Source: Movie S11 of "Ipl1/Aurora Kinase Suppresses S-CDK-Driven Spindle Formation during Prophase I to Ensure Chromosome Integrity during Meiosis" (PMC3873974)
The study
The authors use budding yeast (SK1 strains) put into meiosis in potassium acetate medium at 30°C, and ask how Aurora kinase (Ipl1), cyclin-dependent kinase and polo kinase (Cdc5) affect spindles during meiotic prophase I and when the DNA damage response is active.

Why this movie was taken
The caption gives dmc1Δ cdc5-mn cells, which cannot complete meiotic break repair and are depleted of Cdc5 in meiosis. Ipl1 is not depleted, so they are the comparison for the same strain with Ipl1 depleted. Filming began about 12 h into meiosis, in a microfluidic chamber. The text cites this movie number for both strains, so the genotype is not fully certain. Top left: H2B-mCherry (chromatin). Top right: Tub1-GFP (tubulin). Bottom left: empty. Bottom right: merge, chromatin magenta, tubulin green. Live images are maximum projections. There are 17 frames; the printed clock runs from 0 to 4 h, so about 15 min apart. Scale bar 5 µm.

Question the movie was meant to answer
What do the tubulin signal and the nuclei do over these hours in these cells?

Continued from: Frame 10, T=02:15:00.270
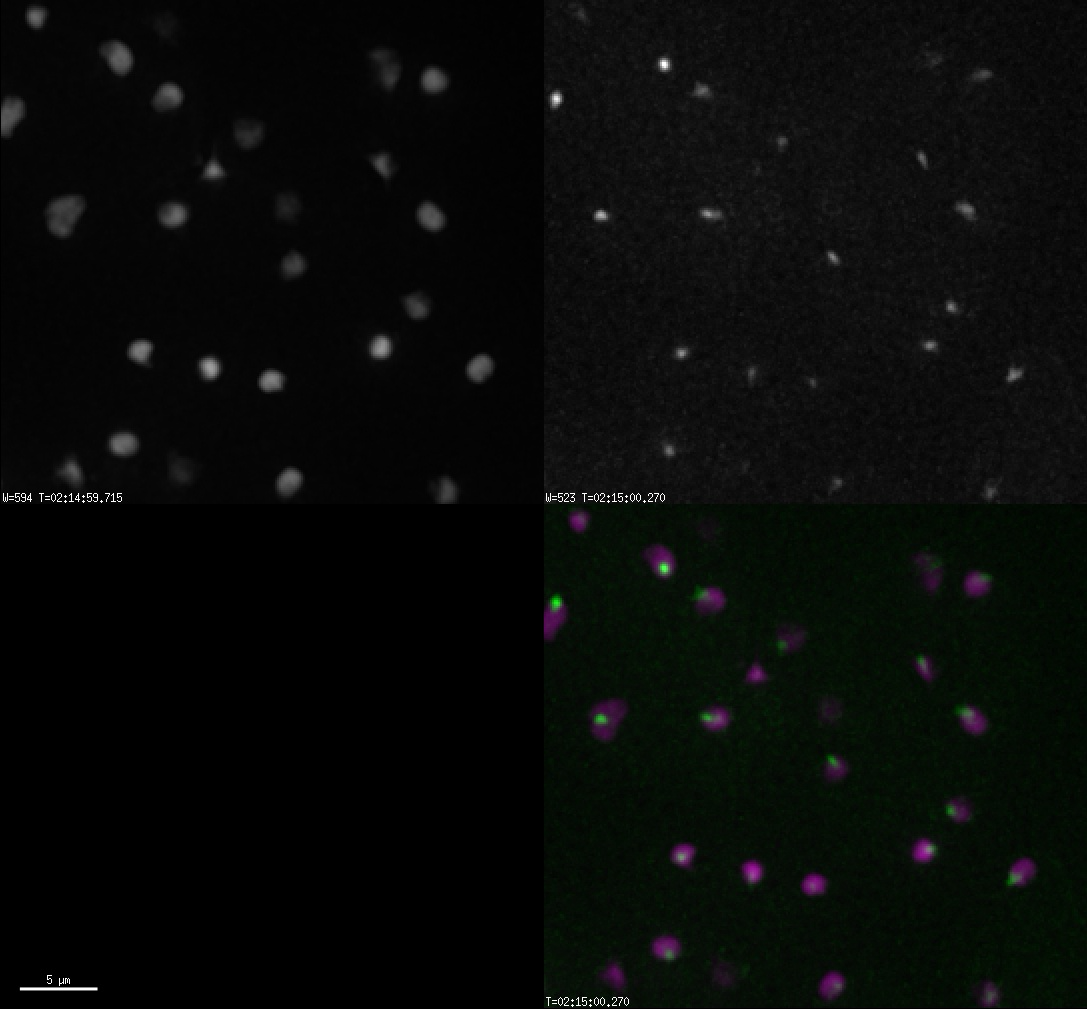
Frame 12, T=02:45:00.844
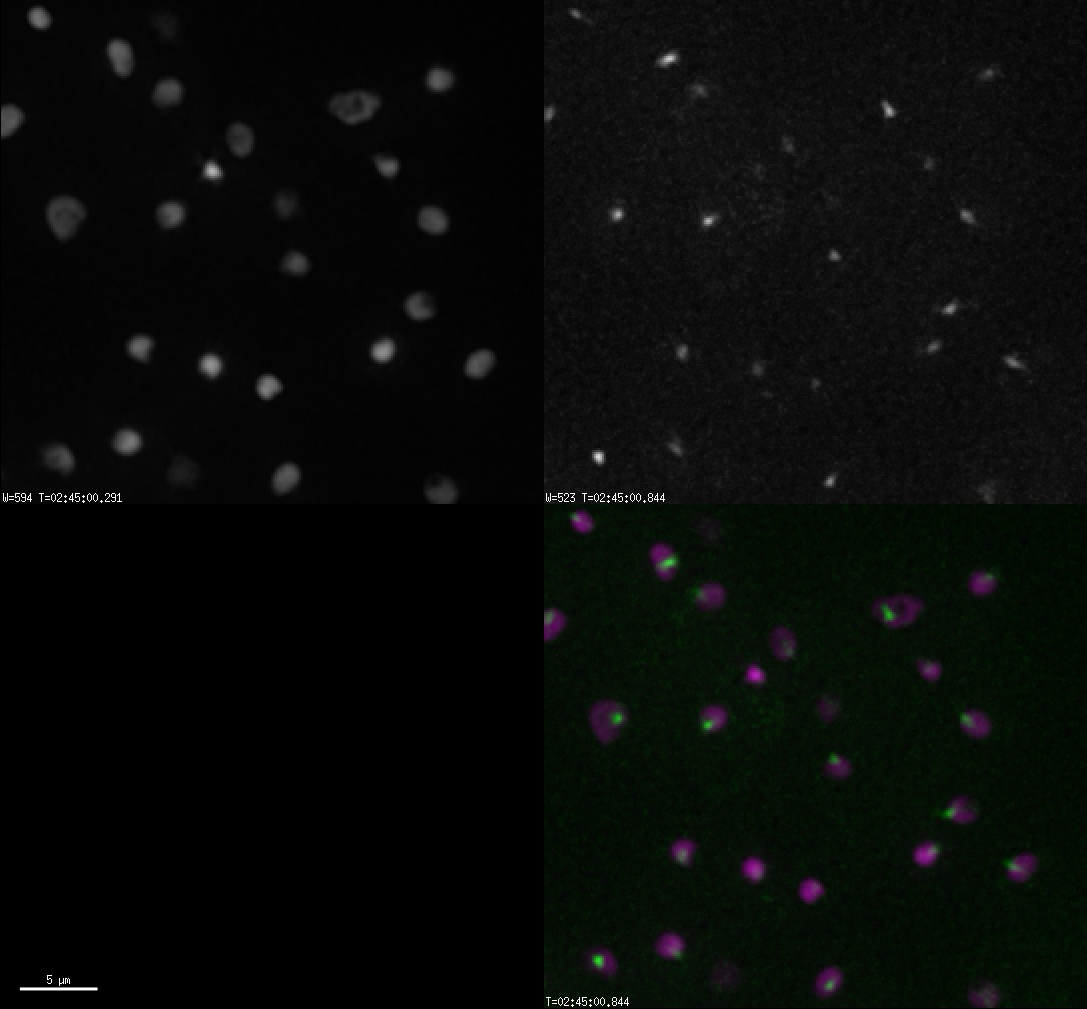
The arrest persists: no nucleus divides and no pole pair resolves. The small triangular nucleus keeps the same outline for about 15 minutes, then becomes compact and bright again, still without a clear Tub1-GFP focus. The upper-right wedge also rounds up. An unchanging outline followed by brightening fits refocusing on a static nucleus. Telomere-led pulls in yeast prophase last only seconds (PMC8656277), so they would not be expected to hold one shape across frames.

The patchy nucleus travels about 3 µm in half an hour and returns sharply as an oval ring of chromatin a little over 3 µm long. The H2B-poor centre may be the nucleolus, or an indentation pressed by a vacuole. Its one Tub1-GFP bar lies toward one end, so a spindle is not stretching it.

In the upper-left cell, the array contracts to a dot and then opens again into a rod of about 1 µm, crossing the nucleus's long axis. A short spindle remains possible, but this repeated cycling fits a tumbling or remodelling array better than progressive elongation. The large left nucleus loses its indentation as its pole moves to the opposite side.

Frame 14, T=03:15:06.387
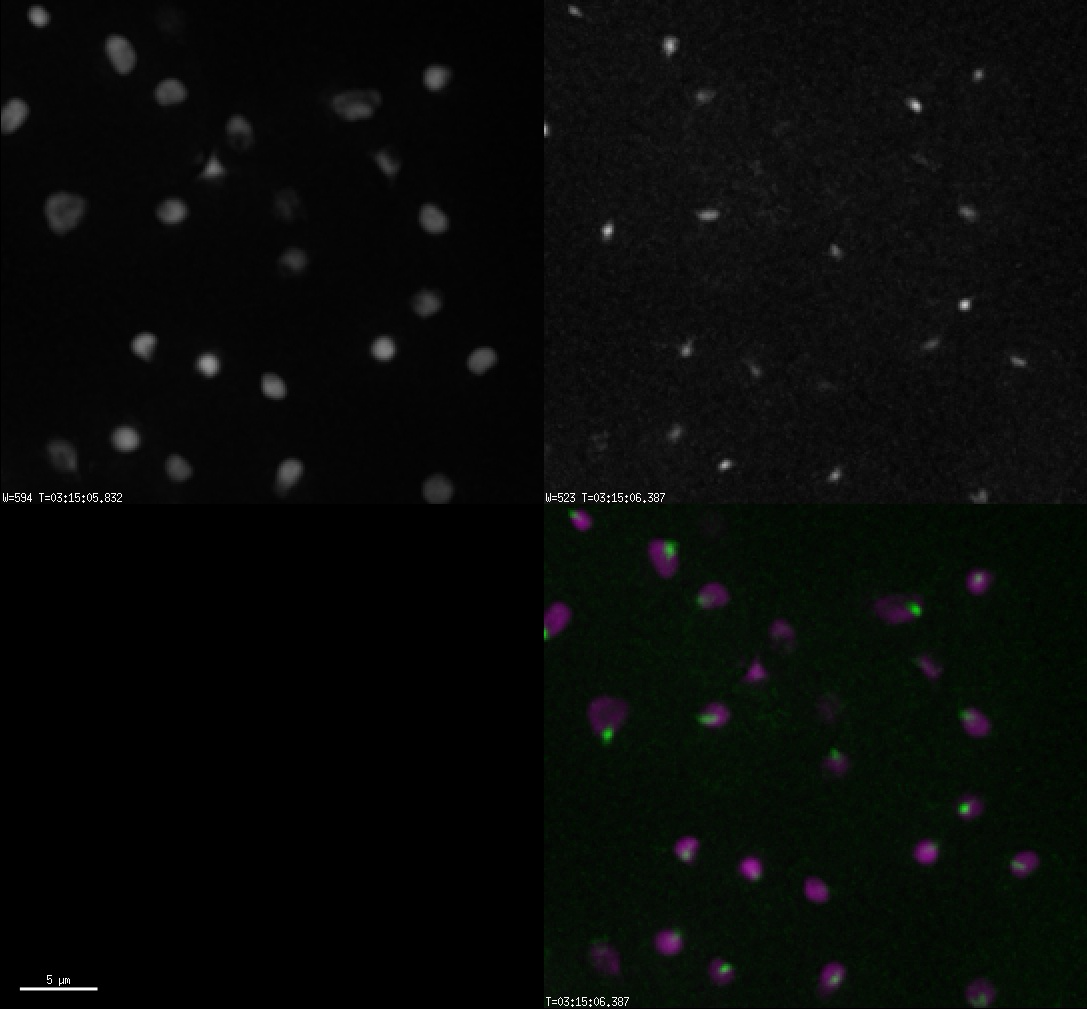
The arrest holds, and the clearest new evidence is that chromatin can be stretched away from its pole. The large left nucleus is briefly drawn into a tapered mass, lengthening from about 3 to nearly 4 µm, with its Tub1-GFP focus near the broad end, then rounds up within 15 minutes as the pole reappears at another edge. A microtubule-driven pull should lead with the pole, so telomere-led, actin-driven pulling is a likelier cause of this tip, although no marker here reports it. This nucleus keeps its brightness throughout, so a focus change does not explain the stretch.

The small bright nucleus becomes compact, then pointed and dim again, in the same orientation as before and while other nuclei dim, which still fits a static nucleus passing out of focus.

In the patchy nucleus, the ring opens into a bent, notched shape, then an elongated one, while its single focus passes from one end to the other. The notch somewhat favours an indentation, though rotation of a nucleolus to the edge could look similar.

The upper-left rod again collapses into a bright dot, then broadens slightly. A mid-left array lengthens to about 1.2 µm, but no separated pole pair is resolved.

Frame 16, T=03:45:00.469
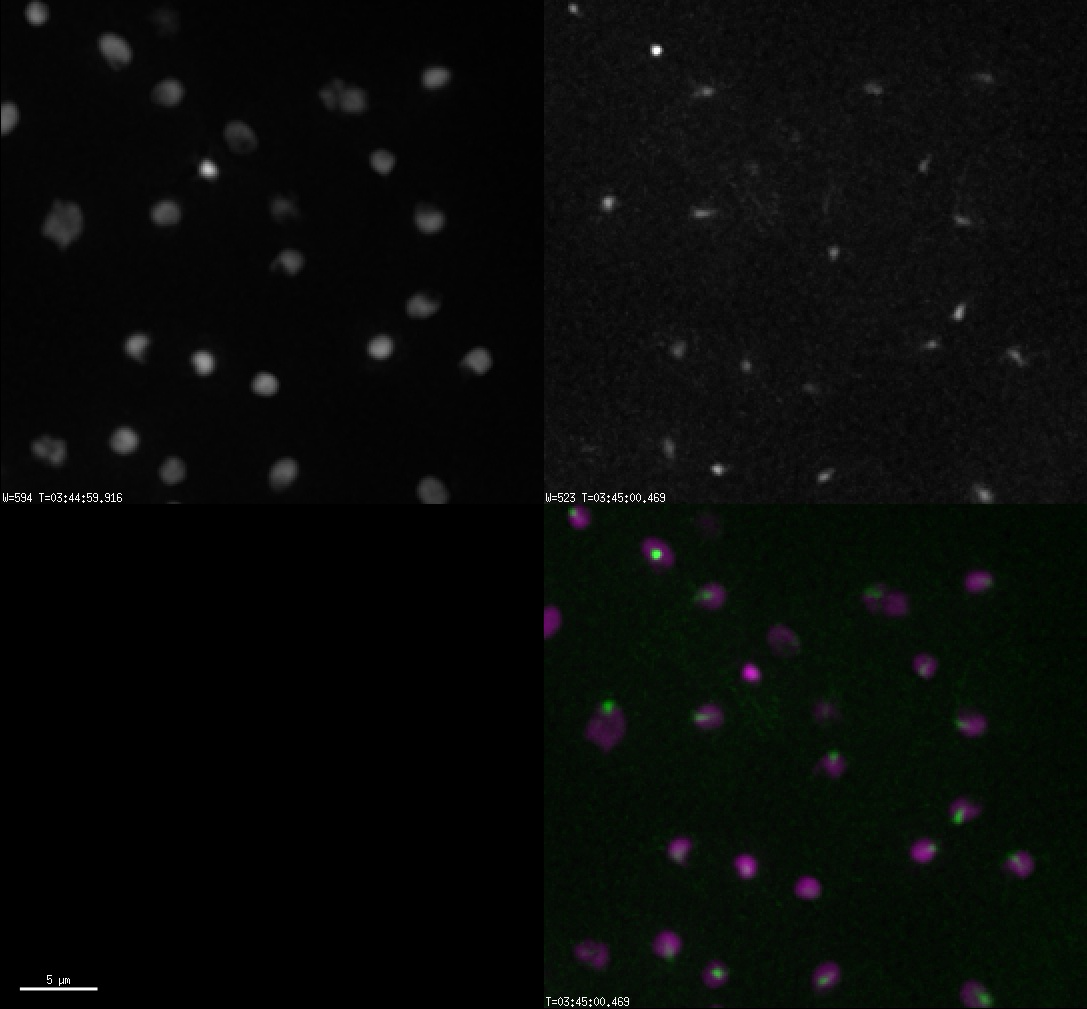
The arrest still holds: no pole pair resolves, and the chromatin changes look like deformation rather than division. The patchy nucleus bunches up, then shows two adjoining lobes spanning about 3 µm, but its Tub1-GFP is only a weak streak over one lobe. With no visible spindle bridging the lobes, this is probably a folded nucleus, perhaps indented by a vacuole or nucleolus. The lower-left nucleus also becomes lobed, after briefly showing a single focus.

In the large left nucleus the pole stays on one side for about 15 minutes, then appears on the opposite side as the chromatin forms a tip pointing away from it, which again favours pulling at sites other than the pole. The small bright nucleus is compact and bright again as the nuclei that had dimmed with it recover, so a return of focus is enough to explain it.

The upper-left array contracts into a round, intense dot over the chromatin, returning to its compact state without lasting elongation. Near the right edge, another dot opens into a roughly 1 µm streak, and a neighbouring array sends a faint, thin filament well beyond its chromatin, probably a cytoplasmic microtubule. Microtubules therefore continue remodelling or tilting independently in each cell.

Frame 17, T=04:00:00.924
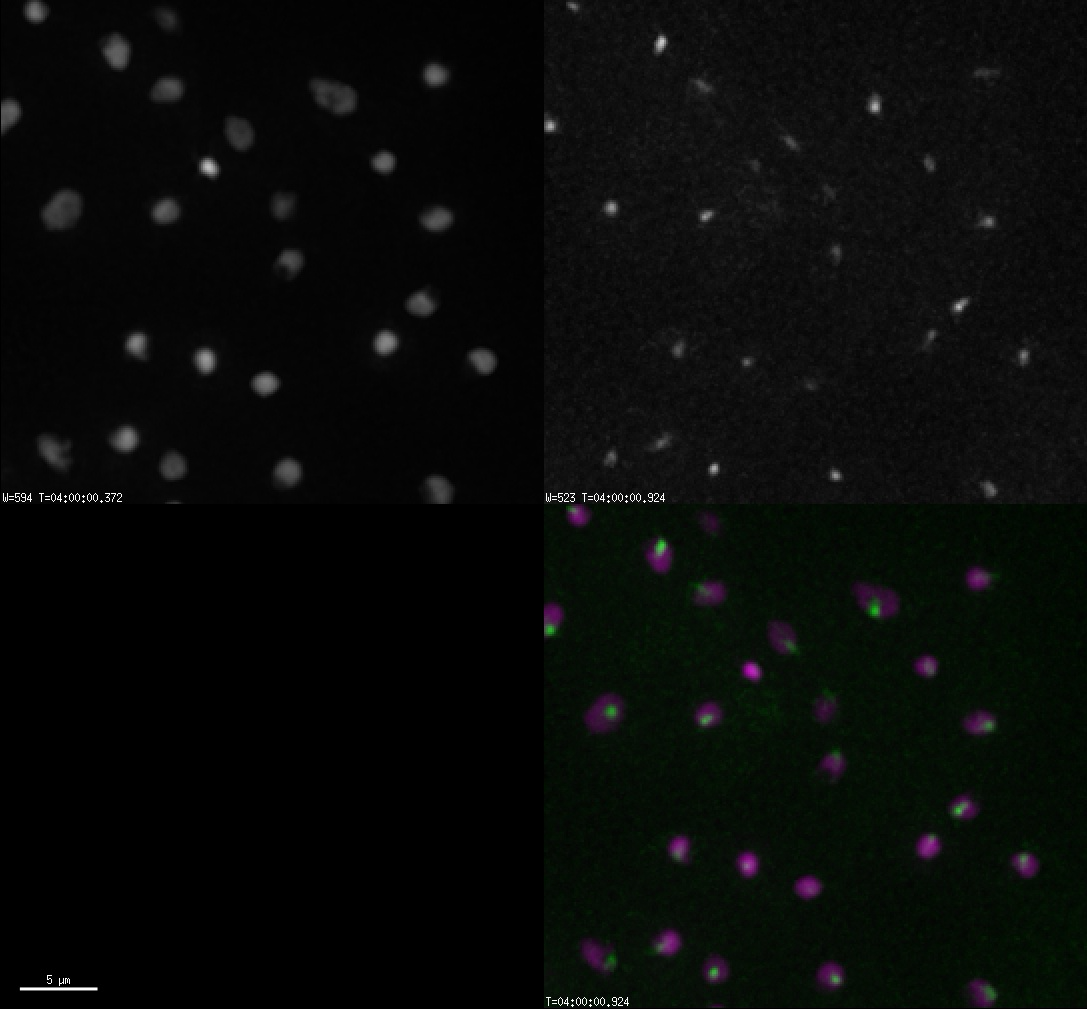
The arrest lasts to the end of the movie: after four hours no nucleus has divided and no pole pair has resolved. The patchy nucleus settles its own question, because its two lobes rejoin into one continuous mass about 3 µm long with a single compact Tub1-GFP focus. That supports folding over division. The large left nucleus also loses its tip and becomes a smooth oval, with its pole now over the chromatin, while the lower-left nucleus stays ragged.

The poles remain mobile. Near the right edge a focus passes from one side of its nucleus to the other, and the upper-left dot opens again into a bar of about 1 µm at the chromatin edge, without lasting elongation. In an upper-right cell the array spreads into a faint band of about 1.6 µm across and just past its chromatin. It could be a loose bundle or a short spindle, and this last frame cannot show whether it would grow.

Compact arrays that remodel without growing into clear spindles fit Ipl1 helping to keep the poles together, if the genotype is as captioned. The checkpoint and Cdc5 depletion could also hold this state, so only comparison with the Ipl1-depleted strain can assign Ipl1's role.

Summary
Yeast embeds its spindle pole bodies in an intact nuclear envelope, where they nucleate microtubules on both faces. In other work, unrepaired breaks in SK1 dmc1Δ cells activate Mek1, which holds meiotic prophase by restraining Ndt80 and CDK–Clb1 activity (PMC6289461); cdc5-mn depletes Cdc5 further. About 12 h into meiosis, at 0 h on the clock, nearly every cell has one undivided chromatin mass, and most have one compact Tub1-GFP focus or short bar. This state lasts to 4 h, but it is dynamic. Arrays change between dots and bars of about 1 µm, and some longer streaks extend past the chromatin (15 min, 1 h, 2 h), probably as cytoplasmic microtubules. Poles move repeatedly around some nuclei, clearly in the large left one between 0 and 1 h. That nucleus also deforms reversibly, stretching from about 3 to nearly 4 µm at 3 h and rounding up 15 minutes later. The patchy nucleus elongates and folds, yet has one mass and one focus at 4 h. From about 45 min, two round nuclei keep an H2B-poor notch away from the pole. Shared dimming marks shifts in imaged depth, and the changing outline of the small bright nucleus follows these shifts.

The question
Over four hours, the Tub1-GFP signal mostly remains a single small focus or short bar that moves and remodels without lasting elongation, and nuclei change shape without dividing. The frames at 0, 1, 2, 3 h 15 min and 4 h show this, so the movie clearly answers the descriptive question. It answers the spindle question only partly. Short bars, such as the upper-left one at 1 h or the faint 1.6 µm band in an upper-right cell at 4 h, could be small bipolar spindles, because no pole marker is present and projection hides tilt. The movie captioned as the Ipl1-depleted counterpart at 12 h looks different: several cells there form spindles of 2–3 µm, and some chromatin masses divide. That contrast supports the genotype in this caption and fits Ipl1 holding poles together, although each movie shows only one field.

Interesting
1. Two round nuclei, one mid-field and one toward the right, keep an H2B-poor notch from about 45 min to 4 h, usually on the side away from the pole. In interphase yeast the nucleolus excludes most chromatin and lies opposite the spindle pole body (PMC5201014), so these are probably nucleoli and the axis may survive this arrest. Confidence is moderate; a vacuole could also press a notch. A nucleolar marker, such as Nop1, with a pole marker and a vacuolar dye would decide.

2. Poles behave differently between cells. In the large left nucleus the pole switches sides within single 15-minute intervals, whereas in the two notched nuclei it mostly stays opposite the notch. The movement is clear, but its cause is not: nuclei may rotate, or poles may slide along the envelope. A pole marker with a fixed nuclear landmark, imaged every few seconds, would separate these, and microtubule or actin inhibitors would identify the force.

3. The small bright nucleus looks like the same triangle, in the same orientation, at 1 h, 1 h 45 min, 2 h 15 min, 2 h 30 min and 3 h 15 min, in frames where other nuclei are also dim, and compact between. It has no clear Tub1-GFP focus. It is probably a static nucleus seen at different depths, perhaps in a dead or inactive cell, rather than one pulled by telomeres and actin, whose pulls last only seconds (PMC8656277). Confidence is fairly high for the focus effect and low for cell death. Full image stacks with a viability dye would test both.

